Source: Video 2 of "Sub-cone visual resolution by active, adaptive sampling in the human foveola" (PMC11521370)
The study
The authors image single cone photoreceptors in the living human foveola with an adaptive optics scanning laser ophthalmoscope (AOSLO) while testing visual acuity, and ask how cone spacing and fixational eye motion relate to resolution. Sixteen healthy participants took part in the main (788 nm) condition.

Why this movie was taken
It shows one experimental run of 20 successive trials in the eye with the lowest sampling cone density (Video 1 is the highest-density eye). In each trial a dark Snellen E, in one of four orientations, is shown for 500 ms under unrestricted eye motion; its size is set by an adaptive staircase. Left: AOSLO retinal video; cones appear as bright spots. Right: Voronoi map of the labelled cones, each cell coloured by its modelled activation by the stimulus. The red circle with white fill marks the cone density centroid, the anatomical centre. Trial number and E gap size (arcsec) are printed. Scale bar 5 arcmin. AOSLO recording was at 30 Hz; no clock is printed and playback timing between trials is not stated.

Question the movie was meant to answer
Where does the stimulus fall on the cone mosaic during each trial, how does that position behave over time and across trials, and which cones does it engage?

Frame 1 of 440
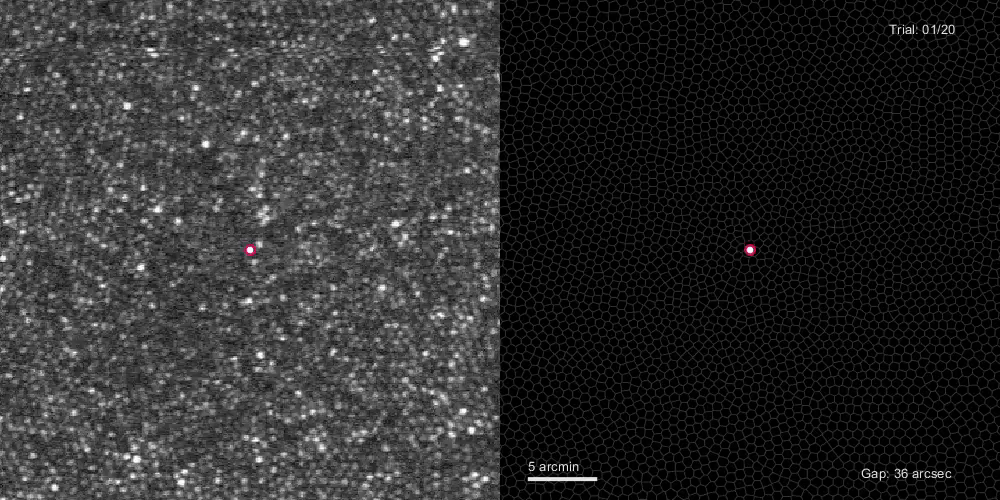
This is the living human foveola, the rod-free patch of retina that supports our finest vision. Each bright spot is a cone guiding the imaging light back out along its length, so spot-to-spot brightness differences mostly reflect optics, not visual activity. From other work, each foveolar cone typically feeds its own ON and OFF midget bipolar and ganglion cells, so cone spacing could limit resolution. A dark E lowers photon catch, which depolarizes cones and raises their glutamate release. Even during fixation, slow drift and occasional microsaccades carry the retina beneath the image, turning a fixed letter into changing light signals in many cones.

The experiment asks where the E lands relative to the cone density centroid, how it travels in 500 ms, and which cones it engages. The mosaic is near-hexagonal with local irregularities, and its Voronoi cells look somewhat smaller near the centroid. By the scale bar, cones there sit roughly 0.6 arcmin apart, so the first 36-arcsec gap spans about one cone, and the whole E, five gaps wide, about five.

The system is at its pre-stimulus baseline: no E is visible on the retina and no Voronoi cell shows modelled activation. A single frame cannot reveal eye motion.

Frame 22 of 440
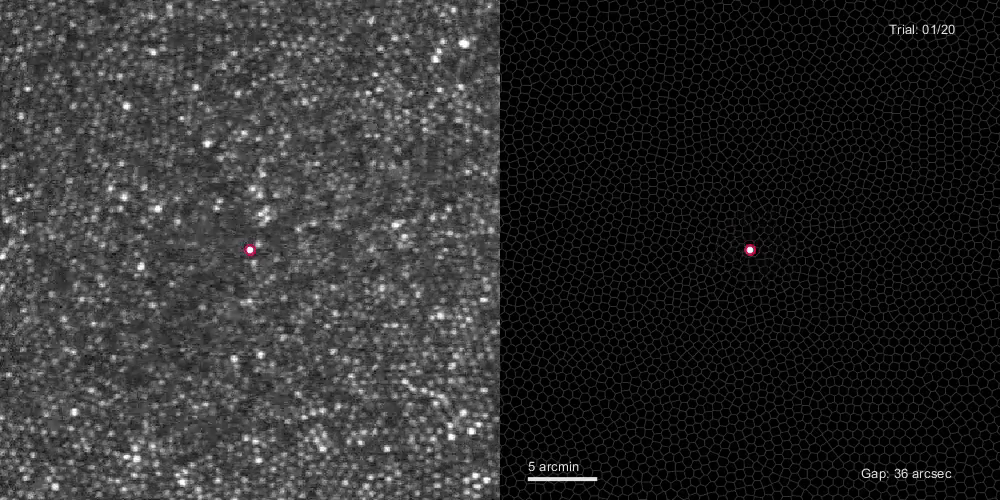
The first E reaches the foveola, and a small, changing group of cones near the density centroid samples it for 15 frames. At 30 Hz that is exactly the 500-ms presentation, so playback within a trial keeps every recorded frame. With the mosaic held in register, the E's movement reports eye movement. Its centre starts about 1 arcmin above the centroid, loops to one side, below, across to the opposite side and back almost to its starting point, never more than about 2 arcmin away. Steps of 0.3-0.9 arcmin per frame, about 17 arcmin/s on average and without any jump, mark this as drift.

The loop is nearly 8 arcmin long, more than two letter widths, although the net shift is almost nil. Bars and gaps therefore sweep over individual cones, probably giving their midget pathways temporal as well as spatial information. The model engages a few dozen cones at once, and about three times as many over the trial. It does so unequally: bars activate some strongly, while gap and edge cones get blurred, partial input. After offset modelled activation is essentially gone, although real cone responses would outlast the stimulus briefly.

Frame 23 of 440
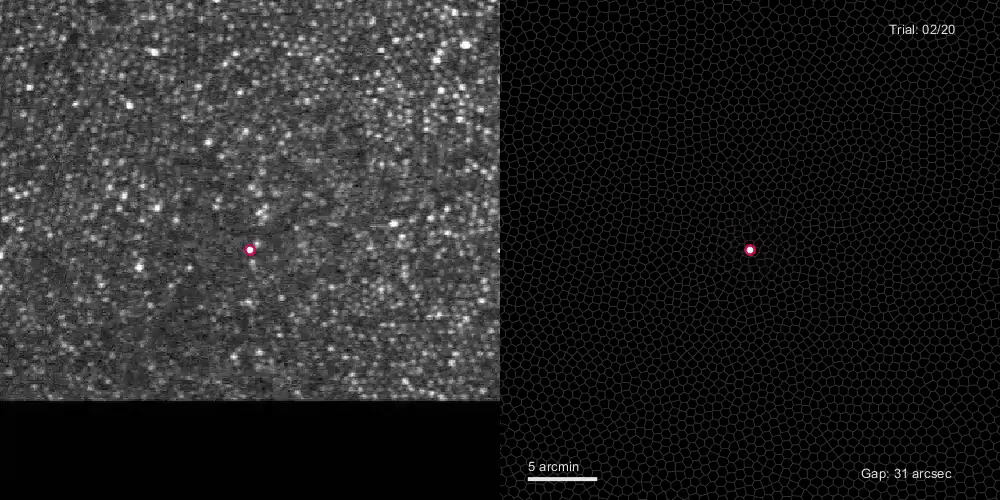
The foveola is back at its pre-stimulus baseline as trial 2 begins: no E falls on the retina and the model activates no cones. The same recognisable cones, such as the small bright cluster just above the density centroid, keep their places beside it. We are therefore following the same mosaic across trials and can compare landing sites cone by cone.

The strip of retina missing from the lower edge probably means the eye now points differently within the scanned field, by several arcmin, although failed registration could also remove it. It does not mean cones were lost.

The staircase has reduced the gap to 31 arcsec, which suggests the first response was correct, although no response is shown. The gap is now slightly smaller than the roughly 0.6-arcmin (36-arcsec) cone spacing estimated earlier, and the whole E will span only about four cones. Optical blur, local cone arrangement and drift should matter more as the letter shrinks.

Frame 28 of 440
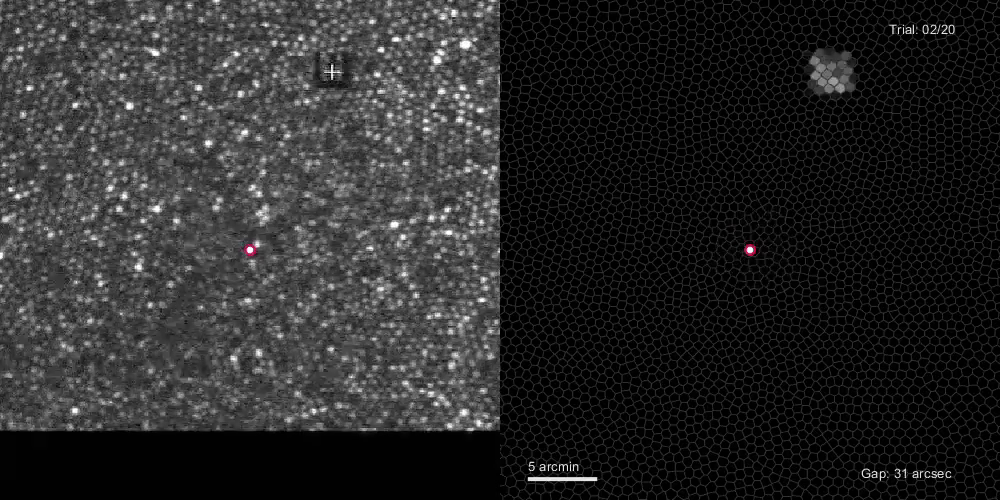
The second E misses the foveal centre: it lands about 14 arcmin from the density centroid, whereas trial 1 stayed within about 2. The missing strip lies opposite the landing site, supporting the view that the eye was already misdirected. Before onset, that strip narrows by about 2 arcmin, quickly at first and then more slowly, so gaze was partly recentring. This could be settling after an unseen saccade or ordinary drift. A lapse in fixation between trials is possible, but its cause is not shown.

An entirely different group of cones now samples the letter. The model partially activates a few dozen, which look slightly more widely spaced than those at the centroid. The 31-arcsec gap is probably smaller than one cone spacing here, giving midget pathways a coarser snapshot. The first two stimulus frames differ by about 0.3-0.4 arcmin, less than a cone spacing and consistent with drift. Even this small motion changes each cone's share of bar and gap.

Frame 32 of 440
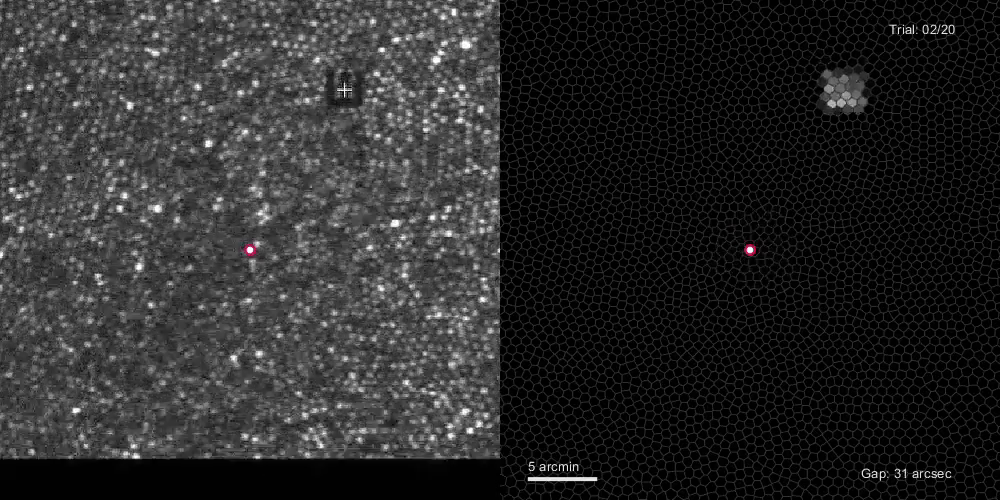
The eye drifts through these frames and makes no corrective microsaccade, so the E stays on off-centre cones. It first slides sideways by about 1 arcmin, then turns toward the density centroid. The net shift is about 1.6 arcmin, roughly three gap widths, yet it still lies about 13.5 arcmin away. Frame-to-frame steps of about 0.4-0.9 arcmin mean roughly 12-27 arcmin/s, a speed typical of drift. The missing strip narrows by a further 2 arcmin, mostly during the turn, so it too reports recentring. A saccade may simply not have been programmed yet, since saccadic reaction times are often 150-200 ms.

Each step is up to about one cone spacing, so new cones enter the sampled patch as others leave. The model's strongest activation falls along the lower row, the E's spine with its arms pointing up. That row brightens and dims as the bar aligns with or straddles cones, which would make their midget signals fluctuate.

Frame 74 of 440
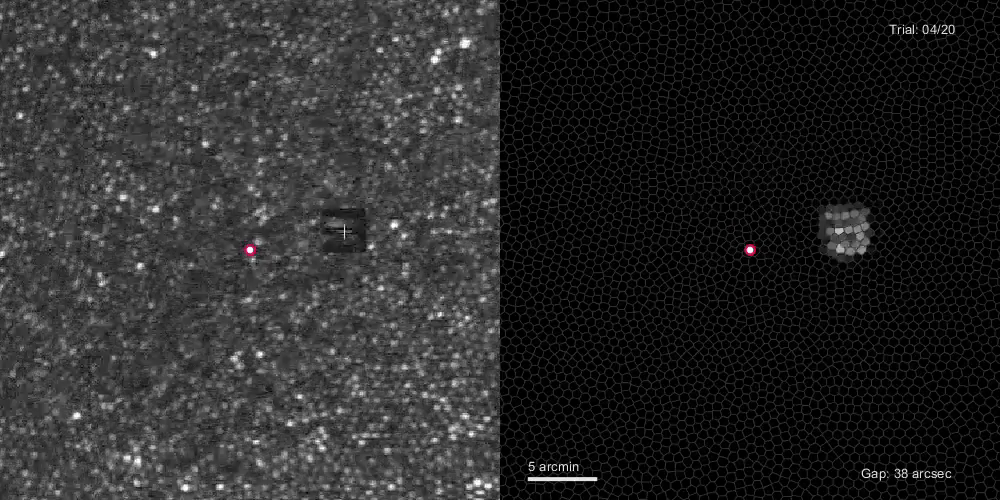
The eye keeps recentring during trial 2, then in trial 3 drifts sideways past the foveal centre. In trial 2 the E moves from about 13.5 to 7.5 arcmin from the density centroid in continuous steps averaging about 27 arcmin/s. The fastest is 1.7 arcmin in one frame, so this is quick drift without a saccade-sized jump, although a very small microsaccade could hide in that step. The missing strip is gone, matching the gaze shift.

Trial 3's E lands about 9 arcmin away, above and to one side. It drifts more than 8 arcmin, almost purely sideways and speeding up from about 15 to 30 arcmin/s, passes above the centroid and ends on the other side. Its distance falls only to about 4.5 arcmin. Trial 4's E lands about 8.5 arcmin out, back on the first side, and has begun to drift inward. Modelled activation vanishes between trials, then returns in different cones.

The gap rises to 42 arcsec, suggesting trial 2 was answered wrongly, then falls to 38, suggesting trial 3 was correct. Off-centre sampling and the tiny gap probably both hurt. At 42 arcsec, above the estimated cone spacing, the model shows three columns under a top row (arms down); in trial 4, three rows join at one side. Bars and gaps now engage largely separate cones, a clearer orientation cue for midget pathways.

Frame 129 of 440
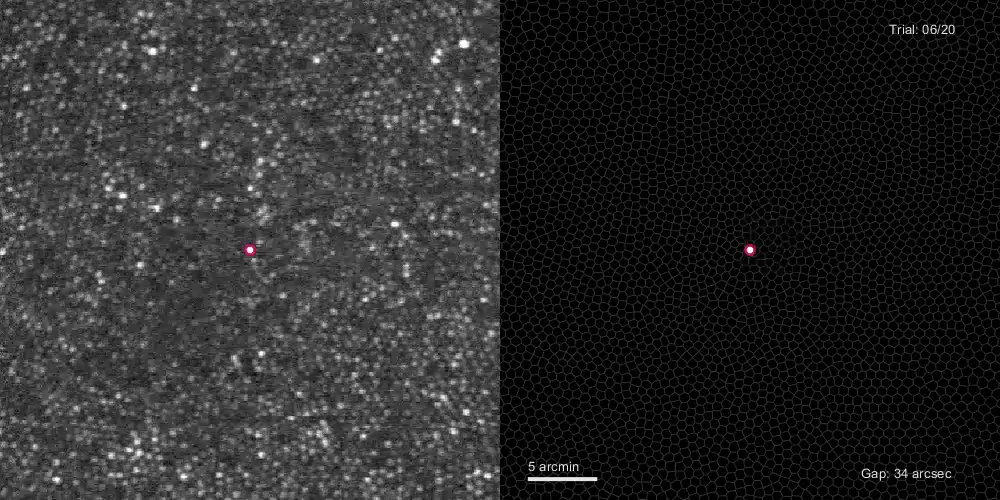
Drift keeps bringing the E toward the foveal centre from different directions, but not equally in every trial. During trial 4 its distance from the density centroid falls from about 7 to just over 2 arcmin, mostly sideways at about 23 arcmin/s, until the letter's edge nears the centroid; it then rises slightly away. The E crosses roughly nine cones, so few carry the same part of the letter throughout.

Trial 5's E lands about 7 arcmin above the centroid and wanders nearly 8 arcmin, yet is still 5.5 arcmin above at offset, so much motion can bring little recentring. A thin missing strip opposite again fits a gaze offset. Trial 6's E lands 4.5 arcmin away, first slips outward, then drifts in until the centroid lies beneath the letter just before offset clears modelled activation. No step exceeds about 1.2 arcmin per frame, so there is no sign of a microsaccade in these trials.

Every landing site so far has lain above the centroid in the image, perhaps hinting at a preferred locus displaced from peak density, as other work reports [PMC8556553].

The gap falls to 36, then 34 arcsec, suggesting correct answers despite off-centre sampling.

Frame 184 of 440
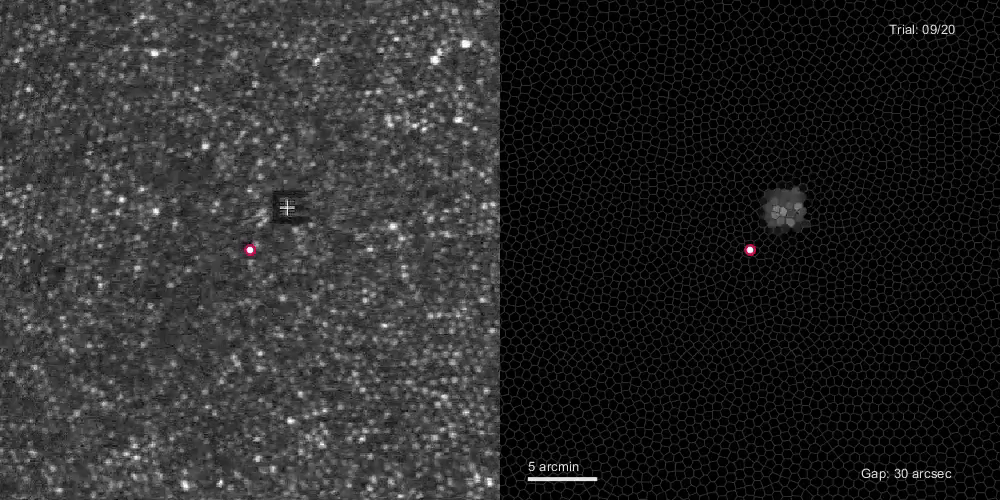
The eye recentres again during trial 7, but only after a short wait. The E lands about 12 arcmin from the density centroid and hardly moves for about 100 ms. It then sweeps mostly down and partly sideways, reaching about 45 arcmin/s, and slows to rest near 5 arcmin. The smooth rise and fall in speed suggests fast drift rather than a microsaccade. The missing strip disappears alongside, again reporting the gaze shift.

Trial 8's E lands under 2 arcmin above the centroid and loops around it, dipping about 1 arcmin below and then rising to end 2.5 arcmin away. Here drift keeps the letter over or beside the densest cones without recentring it. Trial 9's E lands nearly 6 arcmin away, above and to one side, and has started inward. Landing sites therefore continue to lie above the centroid but scatter widely, so any preferred locus is likelier to be a zone than a fixed spot.

The gap falls to 32, 31 and 30 arcsec, suggesting correct answers although gaps are now below my estimated cone spacing. In trial 7 the model still separates three columns of cones (arms down), so graded differences between cones, refreshed by drift, could carry orientation. Trial 9's modelled activation is strong in its first two frames and then dims as the letter moves, probably because the blurred bars now straddle cones rather than because cones weaken.

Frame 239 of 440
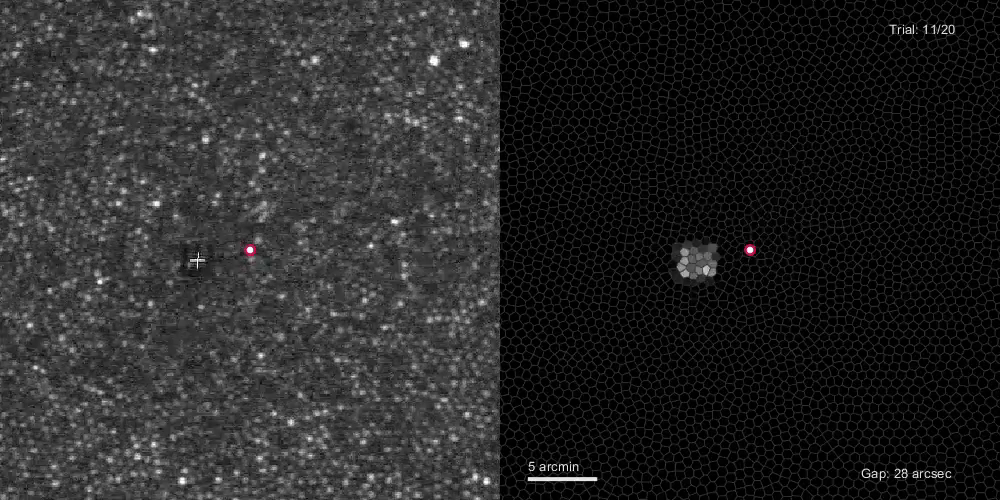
Drift carries the E inward in three successive trials, mostly downward and from both sides of the foveal centre. In trial 9 the E travels from about 4 arcmin away onto the density centroid, so centroid cones lie beneath the letter itself. Their modelled activation waxes and wanes as the bars cross them, as expected from changing alignment.

Trial 10's E lands 6 arcmin away, slides sideways at nearly constant height for about 100 ms, then drifts down to end just over 2 arcmin away. Trial 11's lands 6 arcmin away on the opposite side, rises about 1 arcmin, then sweeps nearly 8 arcmin down past the centroid's level, peaking near 40 arcmin/s, before settling about 4 arcmin to the side. Mean speeds are about 16-24 arcmin/s with no saccade-sized jump. The downward sweep beginning roughly 100 ms after the letter appears recalls trial 7, and could be a drift response to the stimulus as well as a habitual bias.

The gap falls to 29, then 28 arcsec, suggesting correct answers in trials 9 and 10. The letter now covers only about four cones across. In trial 11 the bottom row is brightest at first, then the sides and bottom, hinting at arms up; drift probably adds orientation information by redistributing bars among cones.

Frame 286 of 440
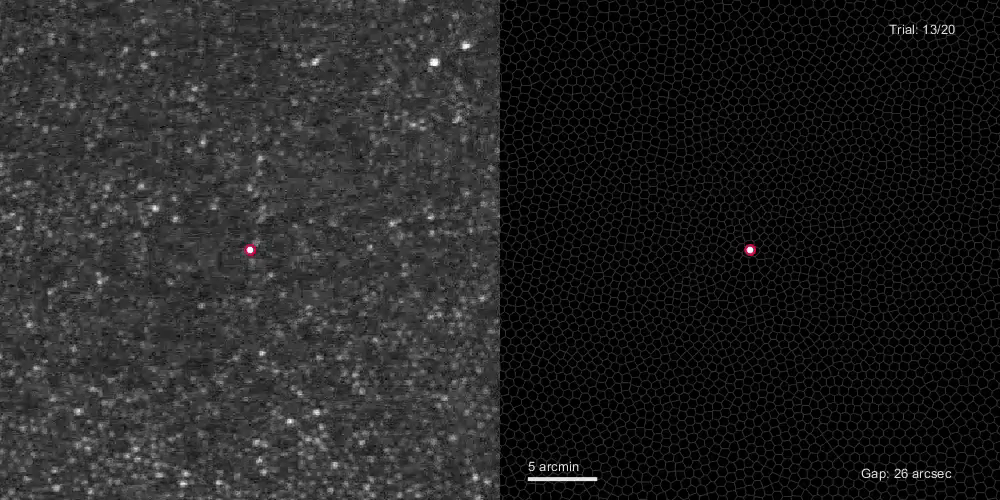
The eye keeps sweeping the E across the mosaic in one preferred direction, and that sweep does not always deliver it to the densest cones. Trial 12's E moves from nearly 10 to 3 arcmin above the density centroid, and the missing strip opposite closes as it does so. Trial 13's lands about 6 arcmin away, mainly to one side, rises about 2 arcmin for the first 100 ms, then falls nearly 6 arcmin and rebounds slightly. It stays 5 arcmin to that side throughout, so its distance is almost the same at offset as at onset.

With trials 7 and 9-11, this makes a repeated downward sweep starting about 100 ms after onset likely, perhaps a habitual drift bias or a drift response to the letter. Both paths average about 20 arcmin/s, with a brief peak near 50 in trial 13; no step is large enough to demand a microsaccade.

The gap falls to 27, then 26 arcsec, suggesting correct answers in trials 11 and 12. A gap now covers roughly 0.7 cone spacing. The model no longer separates bars cleanly, but trial 12's activation stays stronger on one side, the spine. Such graded asymmetry, resampled by drift across fresh cones, could suffice for orientation. Cone reflections have meanwhile dimmed by about a fifth and lost about a third of their contrast since trial 1, gradually, which probably reflects deteriorating optics such as an uneven tear film rather than signalling.

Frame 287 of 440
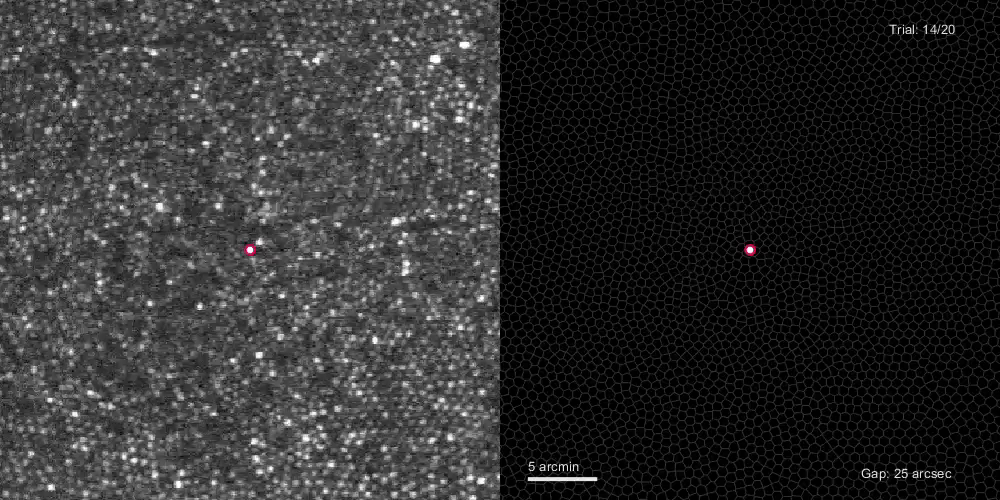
The foveola is back at its pre-stimulus baseline for trial 14: no E lies on the retina and the model activates no cones. The same mosaic is being sampled, since landmark cones keep their places around the density centroid, yet cones across the whole field now look brighter and sharper than at the end of trial 13. So widespread a change points to better optics, probably a smoother tear film, steadier focus or a better-centred pupil after a blink, rather than to visual signalling. If the blur reached the stimulus beam too, trial 13's cones may have received a softer E than the model assumes.

The gap falls to 25 arcsec, suggesting trial 13 was answered correctly despite off-centre sampling. It now covers about 0.7 of my estimated cone spacing, and the whole E only three to four cones. With no retinal strip missing, there is no sign of a large gaze offset, but this cannot predict where the E will land.

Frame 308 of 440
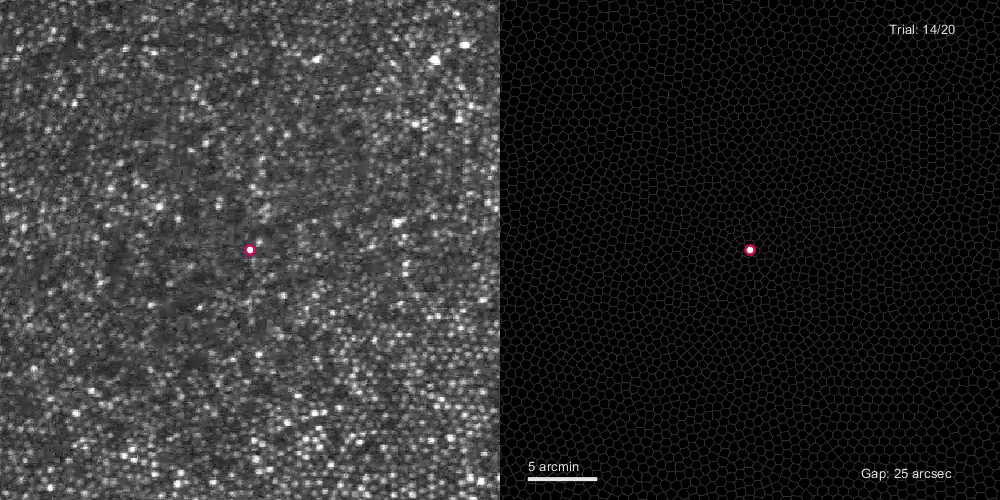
The eye repeats its downward sweep in trial 14, but this time the path curves inward and then overshoots. The E first appears about 8 arcmin from the density centroid, above and to one side. It bows slightly outward as it descends, turns in to within about 4 arcmin beside the densest cones, then slides on below the centroid's level and is nearly 5 arcmin away at offset. The mean speed is about 22 arcmin/s. Steps mostly stay under 1.3 arcmin, with one of 1.8 about 250 ms after onset, so drift explains most of the path, although that step could hide a very small microsaccade.

The net shift of about 8 arcmin is four letter widths, so wholly different cones sample the E by the end. The model engages roughly 20 cones clearly but unequally, without separate bars. Their activation is dim and one-sided partway through, then strong again as the blurred bars change alignment with the cones. Midget pathways would probably have to combine these changing samples. Modelled activation then vanishes while the same mosaic remains in place; the response is not shown.

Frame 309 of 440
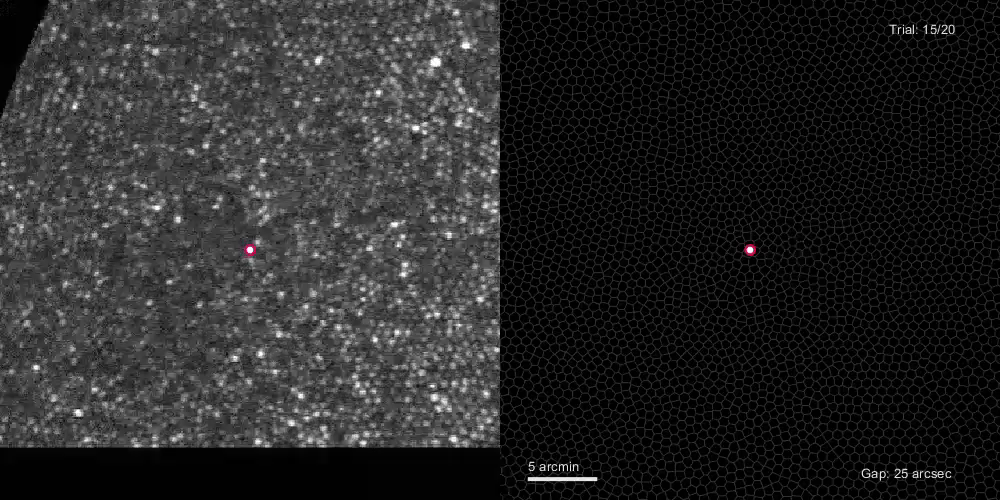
The eye starts trial 15 off-centre and is probably finishing a microsaccade. A strip about 4 arcmin deep is missing along the lower edge, as in earlier trials with offset gaze, but a second missing wedge has a slanted, curved border. AOSLO builds each frame line by line, so that border reads as sideways motion within one frame. It moves about 3.5 arcmin over the first quarter of the visible scan. At 30 Hz this implies hundreds of arcmin/s, far above drift, and the wedge closes as scanning proceeds, so gaze is recentring sideways. A registration error is still possible. No letter is present, so this jump can be read only from the mosaic, but it would be the first microsaccade of the run.

The landmark cones keep their places around the density centroid, and the model activates none. The lower strip suggests the E may land above centre again. The gap stays at 25 arcsec, so trial 14's outcome cannot be inferred; the staircase may be converging near threshold.

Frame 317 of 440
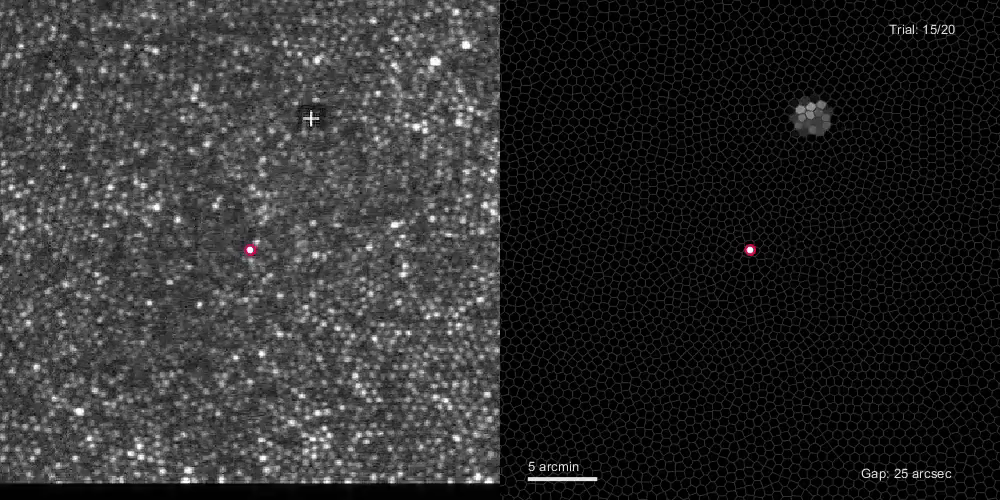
After the probable microsaccade, the eye settles into slow drift, but the E still lands on peripheral foveolar cones. The wedge I attributed to sideways motion is gone one frame later, as expected if the jump was ending, though a one-frame registration error would look the same. The E then appears about 12 arcmin from the density centroid, above it as the lower missing strip suggested. It first slides almost purely sideways, then turns slightly downward, ending about 10.5 arcmin away. Steps of roughly 0.4-0.5 arcmin per frame, below one cone spacing, give about 13 arcmin/s at 30 Hz, typical of drift. The strip narrows too, again reporting recentring.

The net shift of about 2 arcmin is one whole letter width, so the E ends on largely different cones. The model engages only 15-20 of them, and the brightest side changes from frame to frame without resolving bars. At this near-threshold size, midget pathways would probably need to combine samples while accounting for drift.

